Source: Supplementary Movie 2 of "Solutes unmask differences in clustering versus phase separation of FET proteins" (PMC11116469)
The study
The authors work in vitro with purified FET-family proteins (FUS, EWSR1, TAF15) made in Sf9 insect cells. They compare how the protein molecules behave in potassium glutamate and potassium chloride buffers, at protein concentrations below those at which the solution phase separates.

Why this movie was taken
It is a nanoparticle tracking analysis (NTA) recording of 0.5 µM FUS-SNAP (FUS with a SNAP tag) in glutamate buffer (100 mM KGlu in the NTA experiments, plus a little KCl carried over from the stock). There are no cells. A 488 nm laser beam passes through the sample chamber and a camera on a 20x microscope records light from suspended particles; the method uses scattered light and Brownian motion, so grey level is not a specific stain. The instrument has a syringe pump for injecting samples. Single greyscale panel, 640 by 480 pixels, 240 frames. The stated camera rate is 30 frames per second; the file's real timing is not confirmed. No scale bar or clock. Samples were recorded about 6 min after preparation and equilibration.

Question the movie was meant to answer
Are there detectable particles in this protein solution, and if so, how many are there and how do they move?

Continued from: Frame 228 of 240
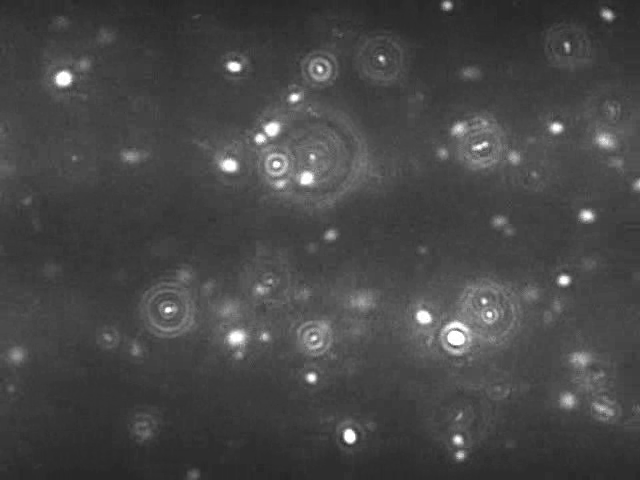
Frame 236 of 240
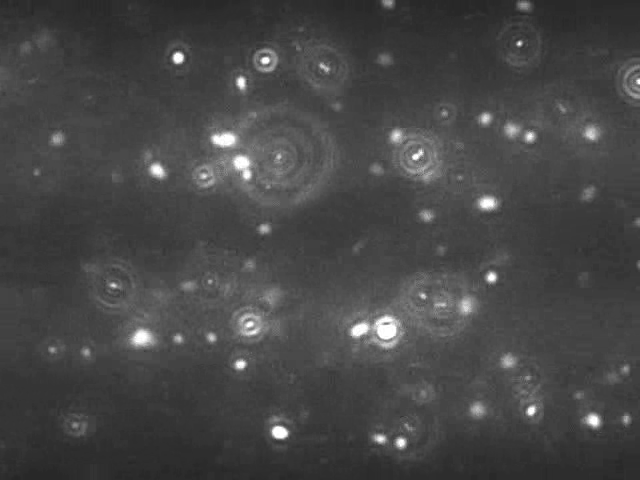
The FUS-SNAP assemblies remain discrete even at close range. The very strong scatterer and the bright particle beside it close until their images touch, swing from a slant to nearly level, then part slightly with both centres resolved. That excludes coalescence over this interval, though a weak contact or neighbouring flow layers would fit.

The small scatterer followed beneath the emerged ringed particle now fails as a bound partner. It lags while the ringed one runs ahead, and ends beneath a strong scatterer that catches up from behind. The bottom-right pair also rotates from stacked to side by side, briefly merging into one elongated image before its gap widens, so it is no rigid dimer.

The pair at the widest-ringed particle's upper-left edge is more persistent. It blends and resolves repeatedly, ending as one elongated image, so weak adhesion remains possible.

Shear continues: the widest-ringed particle travels about half as far as the strong scatterer crossing it. Fresh arrivals keep the suspension populated with particles of very unequal scattering.

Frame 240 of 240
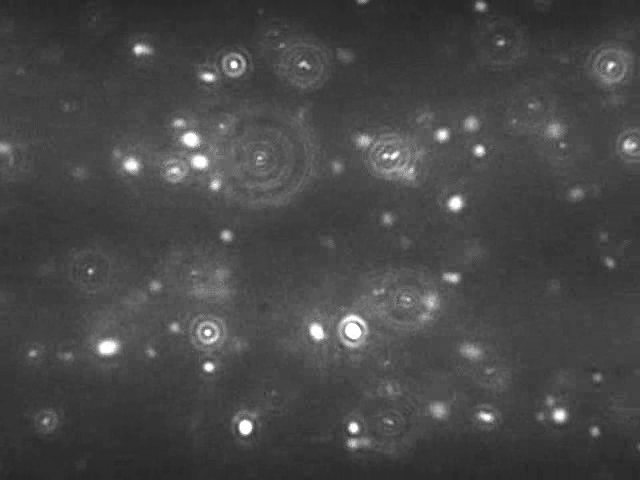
The FUS-SNAP assemblies end the recording as they began, discrete and mobile, and the last persistent candidate fails. The elongated image at the widest-ringed particle's upper-left edge resolves into a strong scatterer and a dim companion above it, with a clear gap. The neighbouring strong scatterer runs ahead of the small one beneath it, roughly doubling their separation, and the very strong scatterer and its partner also part further. The bottom pair turns from side by side to stacked while staying resolved, so it is not a rigid dimer. The widest-ringed particle covers about three-fifths of the distance of the very strong scatterer.

Over the movie, several dozen scatterers remain in view and none is shown to coalesce, which fits dispersed assemblies with at most weak, reversible contacts. Their Brownian jitter varies far less than their brightness, so most of those that could be followed probably differ only modestly in size. This movie alone cannot prove they are FUS, exclude dust or aggregates, or show a glutamate effect; that needs buffer and chloride controls. Monomers and small oligomers remain unseen, so the assembled fraction is unknown.

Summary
FUS molecules attract one another through weak contacts between tyrosine-rich and arginine-rich regions [PMC5927716]. FET proteins also form clusters below the phase-separation threshold [PMC12673092]. Several dozen scatterers, probably such assemblies, are present in the first frame and throughout the roughly 8 s recording (stated rate, unconfirmed). They formed before filming, so assembly itself is not seen.

By 0.3 s (frame 10) they move as separate bodies, sharing a leftward flow with individual Brownian motion on top. The flow is sheared, probably by depth: fast particles stay fast along it, whereas their up-and-down motion keeps no memory. A typical particle crosses the field in about 2.8 s, so by 3.7 s (frame 111) nearly all the first population has been replaced. Particles repeatedly overlap and part: one merged spot at 1.5 s (frame 46) resolves by 1.7 s. A lobed pair at 4.7 s (frame 141) resolves, closes and resolves again before leaving. A strong pair converging by 5.7 s separates by 6.8 s (frames 171–204), and another pair repeatedly meets before breaking apart by 7.6 s (frame 228). No coalescence is shown, although an overlapping ringed pair leaves unresolved. The assemblies end discrete and mobile.

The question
The movie partly answers the question. Detectable particles are clearly present: counting intensity peaks gives about 87 per frame at a permissive threshold and 48 at a stricter one. These counts are approximate, because rings add peaks and overlaps hide them. The same counting in the companion 0.25 µM recording gives about half as many (42 and 22), as expected if the scatterers come with the protein, provided camera settings match; contaminants in the stock would scale too. Number per millilitre needs the sampled volume. The particles move by directed, sheared flow plus free diffusion: their up-and-down mean square displacement grows in proportion to time. Sizes need a scale, confirmed timing and tracks corrected for local drift. The movie does not prove that the particles are FUS, reveal unseen monomers and small oligomers, or show a glutamate effect; matched buffer and chloride recordings are required.

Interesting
First, close pairs rotate and separate instead of rounding into one body (frames 141–159, 171–204 and 204–228). This could mean weak or non-sticky surfaces, but depth overlap is likelier, so confidence is low. In low-salt buffer without glutamate, light scattering from FUS-SNAP clusters likewise gave no sign of cluster–cluster coalescence [PMC12673092]. Two-colour FUS assemblies imaged in three dimensions, or brought together with optical tweezers, would test contact and fusion.

Second, brightness is a poor guide to size. Brownian step size barely depends on brightness, and varies between followed particles little more than expected for one size. A twofold difference would stand out, though very fast particles are lost from tracking. Exceptionally strong scatterers recur from frame 22 onward and jitter somewhat less, so they are probably at most a few times wider. Confidence is moderate about size, low about identity: large assemblies, aggregates or contaminants. Buffer-only runs, centrifugation, fluorescent SNAP labelling and reversal by dilution would help.

Third, bright particles are more numerous in frames 214 and 240 than in frame 1, but their number first falls by about half around frames 80–120. That dip and the rapid turnover favour uneven sample carried past the camera over growth. Clusters do grow over tens of minutes in other work [PMC12673092]; repeated recordings over an hour, with flow stopped and a chloride control, would test this here.

